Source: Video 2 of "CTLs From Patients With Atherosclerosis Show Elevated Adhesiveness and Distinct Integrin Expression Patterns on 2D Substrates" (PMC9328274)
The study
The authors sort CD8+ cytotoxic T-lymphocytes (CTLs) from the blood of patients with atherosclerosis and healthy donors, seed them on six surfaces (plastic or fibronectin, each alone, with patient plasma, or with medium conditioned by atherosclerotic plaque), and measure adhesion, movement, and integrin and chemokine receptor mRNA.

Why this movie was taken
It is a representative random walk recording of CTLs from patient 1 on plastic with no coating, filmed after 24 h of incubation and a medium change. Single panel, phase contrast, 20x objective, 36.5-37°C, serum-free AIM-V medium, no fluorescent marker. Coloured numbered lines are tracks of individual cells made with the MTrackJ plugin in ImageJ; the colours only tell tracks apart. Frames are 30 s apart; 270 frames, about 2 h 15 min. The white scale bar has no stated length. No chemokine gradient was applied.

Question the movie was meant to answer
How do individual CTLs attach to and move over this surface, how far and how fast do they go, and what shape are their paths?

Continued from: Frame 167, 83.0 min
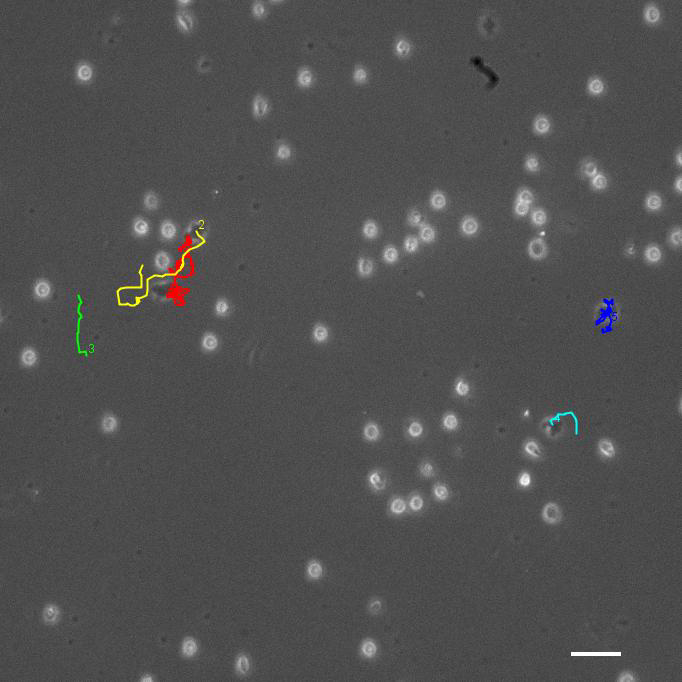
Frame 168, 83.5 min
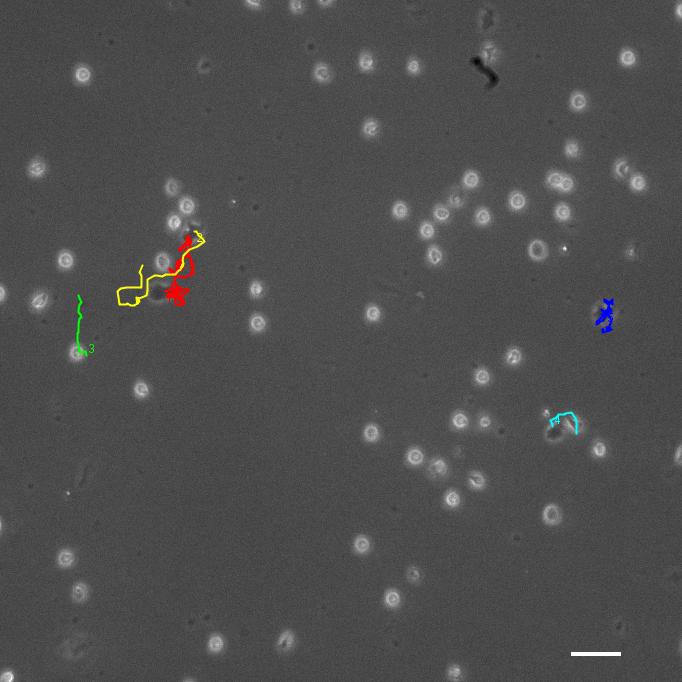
Cell 4 stays gripped but briefly stops advancing. Its track end barely moves, while its patchy body becomes a darker, rounder patch with a more even rim, as if uneven protrusions had spread out or partly withdrawn and no front now dominates. The first crawler's body beside its knot looks similarly broad and dark, so it may have drawn in its stretch, but because both changed together, a slight focus shift could contribute.

Cell 2 shifts back by perhaps half a diameter, so its sideways turn did not persist either. These pauses fit a walk of short steps with frequent loss of polarity.

Loose cells still move about two to four diameters. A narrow body with an oblique bright streak now lies against cell 4, most likely the similar one that was below it, carried in by flow. Round cells come alongside cell 2 the same way, and another lies on cell 3's old track; one frame cannot show capture. Cell 5, both thin-rimmed cells, the partner and the round cell below centre hold.

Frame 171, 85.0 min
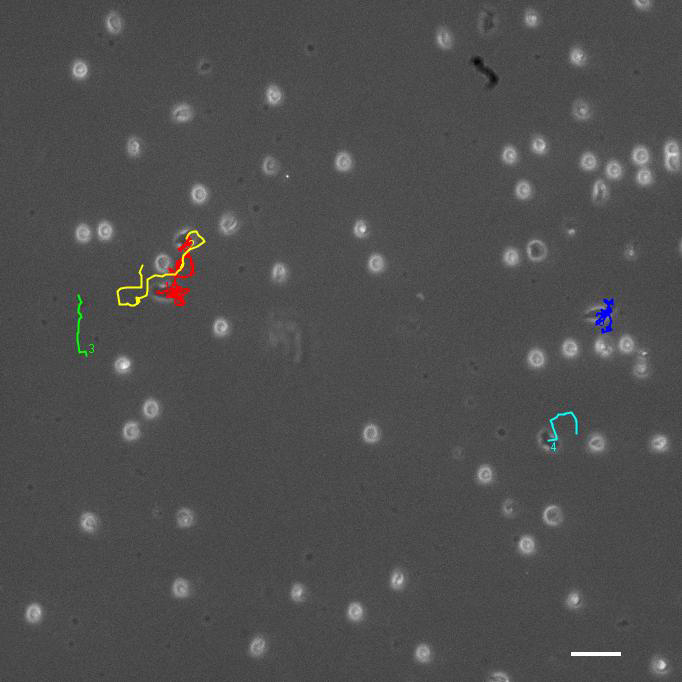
All four tracked CTLs still attached are reaching or stepping to the same side, against the flow's main component, which none of my earlier intervals showed. Cell 4 ends its pause, moves down, then turns sideways, covering about one round-cell diameter in total. The first crawler breaks from its knot by nearly a diameter in the last minute, and cell 2 bends back about half a diameter toward its partner. Cell 5 narrows by 84.5 min into a tapered tip that extends slightly beyond its earlier margin, while its track hardly moves. That favours active protrusion over passive stretching by drag.

This coincidence reopens the upstream bias I discounted, perhaps integrins sensing drag, but 1.5 min and four erratic cells could match by chance.

The narrow body beside cell 4 and the round cells beside cell 2 and on cell 3's track have gone, so none was captured. Both thin-rimmed cells, the partner and the round cell below centre hold.

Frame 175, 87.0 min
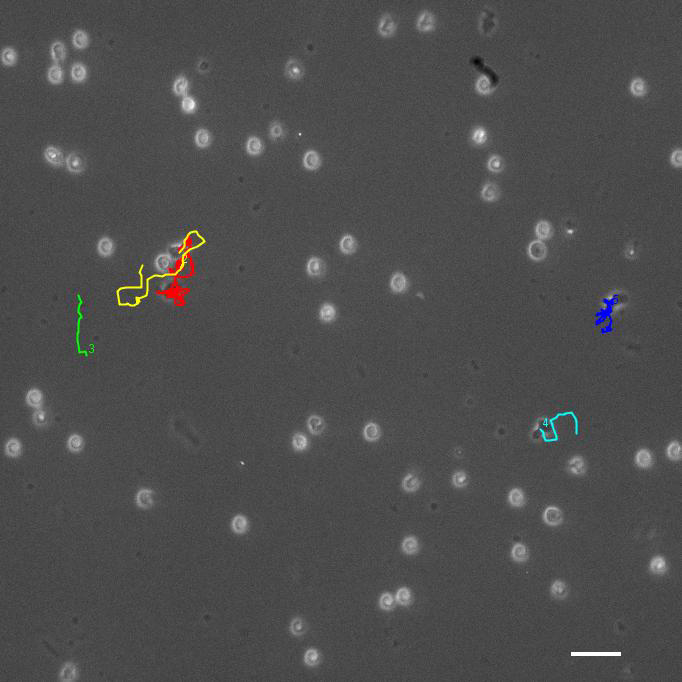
The shared upstream reach of the last note has broken up, making coincidence more likely than a real response to drag. Cell 5 reverses first: its tapered protrusion is withdrawn by 85.5 min, then its thin body extends to the opposite side and its track advances a little over one round-cell diameter by 87 min. This run follows the flow. Loose cells move roughly two diameters or more per half-minute, so cell 5 remains attached; probably a new actin-driven front replaced the collapsed one, although drag may have favoured that side.

The first crawler draws back into its knot, so its breakout was another probe. Cell 4 edges further against the main flow, then turns upward, covering under one diameter, while cell 2 continues back along its rounded partner. Each cell thus keeps changing direction on its own schedule.

Capture continues: a round cell comes to rest on open plastic above centre at 85.5 min and stays there. A loose cell lies against a thin-rimmed cell, but one frame of contact cannot show capture. Both thin-rimmed cells, the partner and the round cell below centre still hold without crawling.

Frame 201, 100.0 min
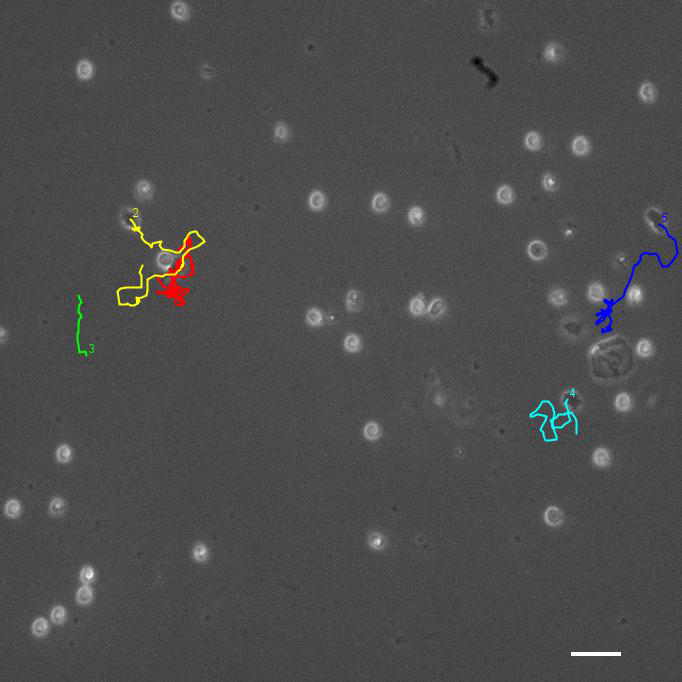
Cell 5 has become the most persistent traveller so far, after half an hour of shuffling: it covers roughly seven round-cell diameters in 13 min, ending about five from where the run began. It leaves its knot almost straight, dips near 95 min, then curves up and back against the main flow by 100 min with an elongated, thin body. That turn weakens my suggestion that drag chose its side. Probably one actin front now survives long enough to be steered rather than replaced.

Cell 2 finally leaves its rounded partner, slowly and mostly upstream, pausing around 95-97 min. Cell 4 goes just as actively but loops across its own track, gaining only two diameters. Similar motility thus gives very different displacement, depending on persistence.

The first crawler remains attached. Its dark body shows at the edge of its knot at 93-94.5 min, then it moves up against cell 2's rounded partner by 97 min and stays thin and half hidden there. A large folded body, probably debris, drifts right but downward while most loose cells keep drifting slightly upward, so it probably rides at a different height. Both thin-rimmed cells, the partner and the round cells below and above centre hold; the loose cell touching one thin-rimmed cell was not captured.

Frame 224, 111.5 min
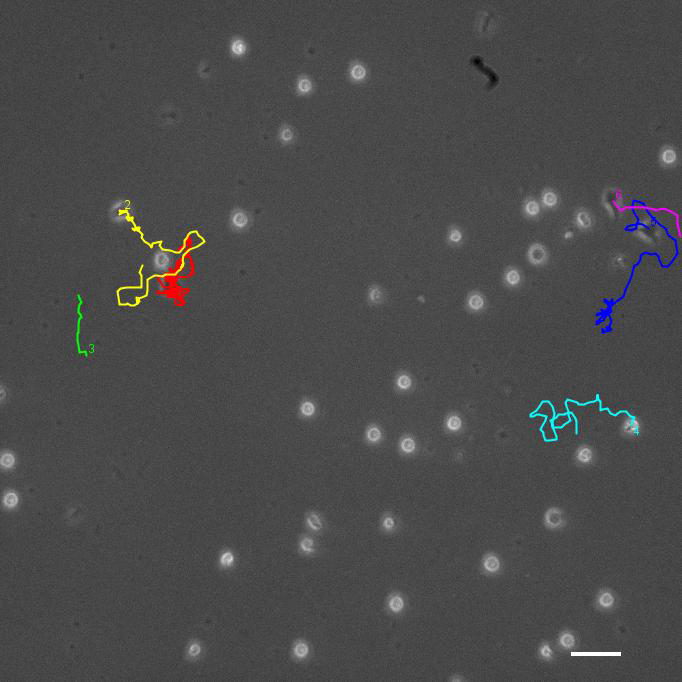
Cell 6, newly tracked, crawls in from the downstream side of the field, so drift cannot have brought it here. From about 106 min it moves upward, then runs nearly straight against the main flow, covering roughly five round-cell diameters in under 6 min. Its thin, dark body probably has one stable actin front, but a single cell does not restore the upstream bias.

Cell 5 loses the persistence I described: it turns back, loops across its own track and ends less than two diameters from its 100 min position. It meets cell 6 near 109.5 min; by 111.5 min they have separated in opposite directions. Contact may have reset cell 5's polarity, though it had turned already, and their overlap allows a swap of track identities.

Cell 4 shifts nearly four diameters downstream, brighter and more compact from about 106 min, probably partly retracted, but still gripping as loose cells pass. Cell 2 nearly stalls. The first crawler stays thin and close beside cell 2's rounded partner, its body mostly hidden by the track. A round cell caught upstream at about 74 min, which never spread, is gone by 106.5 min. The other anchored cells hold, including the round one caught above centre at 85.5 min.

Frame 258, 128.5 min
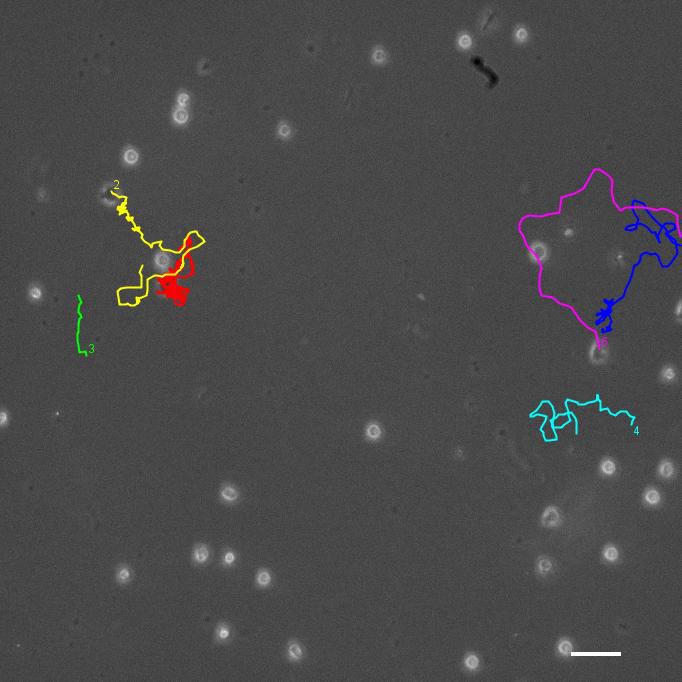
Cell 6 is now the most persistent crawler in the movie, covering roughly 17 round-cell diameters in 17 min. It climbs, swings out against the main flow, then turns down past a thin-rimmed cell and back downstream in a wide open arc. Its pace stays near one diameter per minute whichever way it heads, so neither drag nor an upstream bias steers it. Probably one actin front survives and is gradually redirected. It brushes the anchored thin-rimmed cell around 121-123 min without stopping, and that cell stays put.

Cell 4 is still in place at 112 min and gone at 112.5 min, so it has probably detached. The brighter, compact form I called partial retraction may have been loss of grip beginning. Cell 5 loops near the downstream edge and crosses it at about 121.5 min; a thin body partly visible further along that edge at 125.5-128.5 min is probably the same cell still crawling.

Cell 2 shuffles until about 125 min, then advances roughly one diameter, thin and dark again. The first crawler keeps shuffling within its knot. Cell 2's rounded former partner and the other anchored cells hold; the second thin-rimmed cell looks angular, as it has briefly before.

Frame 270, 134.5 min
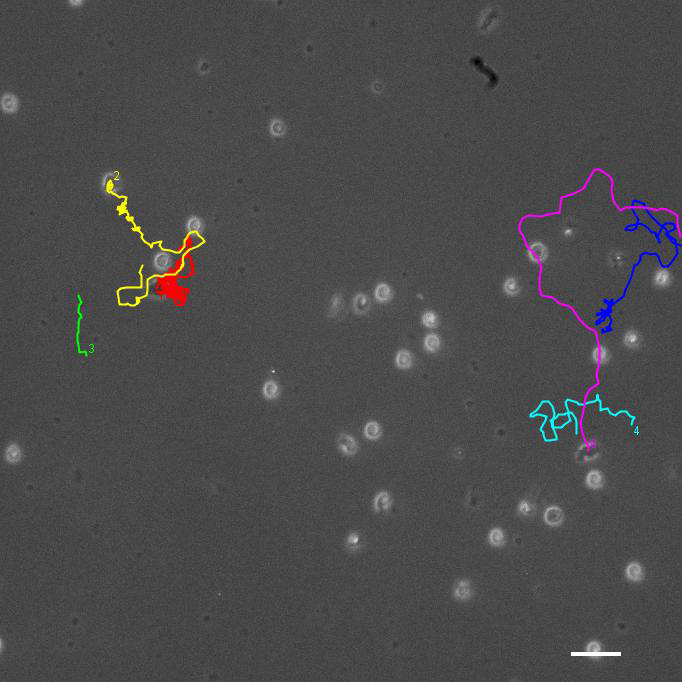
Cell 6 keeps nearly one heading to the end of the recording, crawling another six or so round-cell diameters in 6 min, mostly against the flow's upward component. Its pace stays near one diameter per minute while a loose touching pair drifts at about six. It bends sideways by less than a diameter at 131-131.5 min, just as it reaches cell 4's old path, then crosses without turning along it, so any trail left there does not visibly guide it. By 134.5 min its thin body forms a broad crescent around the track's end, probably a wide actin-rich front that is gradually redirected.

Cell 2 stalls after its last step, knotting within about half a diameter. The first crawler still shuffles within its knot, its thin body showing on the side nearest cell 2's early path. Cell 2's partner, both thin-rimmed cells and the round cells below and above centre hold; the second thin-rimmed cell is evenly round again, so its angular look was brief.

Bare plastic thus supports reversible grip and crawling in a few CTLs, with speeds modest and paths ranging from local knots to long arcs. Polarity persistence, more than attachment, probably sets how far each one gets.

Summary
A CTL crawls by gripping briefly, pushing out an actin-driven front, contracting its rear and releasing. Most cells here never enter this cycle: they drift past at about four to five diameters per minute in flow that never stops. Some drifting bodies resemble tumbling discs, so red cells may be mixed in. A few cells grip and thin out, then crawl at different times. The first crawler probes around a touching pair from about 9 min, then shuffles beside it until the end. Cell 2 spreads at 58-59.5 min and wanders until the end. Cell 3 attaches by 67 min, crawls, rounds up and is lost by 76. Cell 4 is caught at 77 min, crawls from 79 and is lost by 112.5. Cell 5 is caught at about 32.5 min, stays round until about 56, shuffles, runs from 87 to 100, then loops and crosses the field edge at about 121.5. Cell 6 makes the longest path, from 106 min. Other round cells are caught and hold without spreading: three let go after about 29 to 42 min, and one holds from 85.5 min to the end.

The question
Partly. Attachment is sparse, reversible and variable: cells 3 and 4 are lost, while both thin-rimmed cells and the central round cell hold from 0 to 134.5 min. Paths differ widely (134.5 min). The first crawler knots, ending about three diameters from its start. Cell 4 travels about 15 for a net three, cell 2 about 20 for a net four or five, and cell 6 about 28 for a net 12. Mean pace is roughly 0.3-1 diameter per minute, perhaps 2-10 µm/min if cells are 7-10 µm wide. The unstated scale, selected tracks and cells leaving prevent absolute speeds or an attached fraction. Six tracks cannot establish a random walk, and one movie cannot compare surfaces.

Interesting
Some cells hold without crawling: both thin-rimmed cells, cell 2's partner, the central round cell and the later round captures. Grip may not trigger polarity, or these cells may be unhealthy or not CTLs. The holding is certain, the cause is not. Test with viability dye, a CD8 label, contact imaging and integrin blocking.

Attached cells switch between waiting, knots and runs. Cell 5 waits over 20 min, shuffles for half an hour, covers seven diameters in 13 min, then loops; cell 4 spreads within 2 min of capture. Persistence of the actin front may set range more than attachment does. I am confident of the switching, moderately of the mechanism. Test with F-actin and myosin reporters and turning-angle statistics.

At 85 min four attached cells reach or step upstream together, and cell 6 later enters against the main flow. T cells crawl upstream on ICAM-1 through LFA-1 in other work (PMC10651737), so integrins might sense drag here, but the shared reach ends by 87 min and cell 6 also turns downstream, so confidence is low. Test in a flow chamber with reversed flow and LFA-1 or VLA-4 blocked.

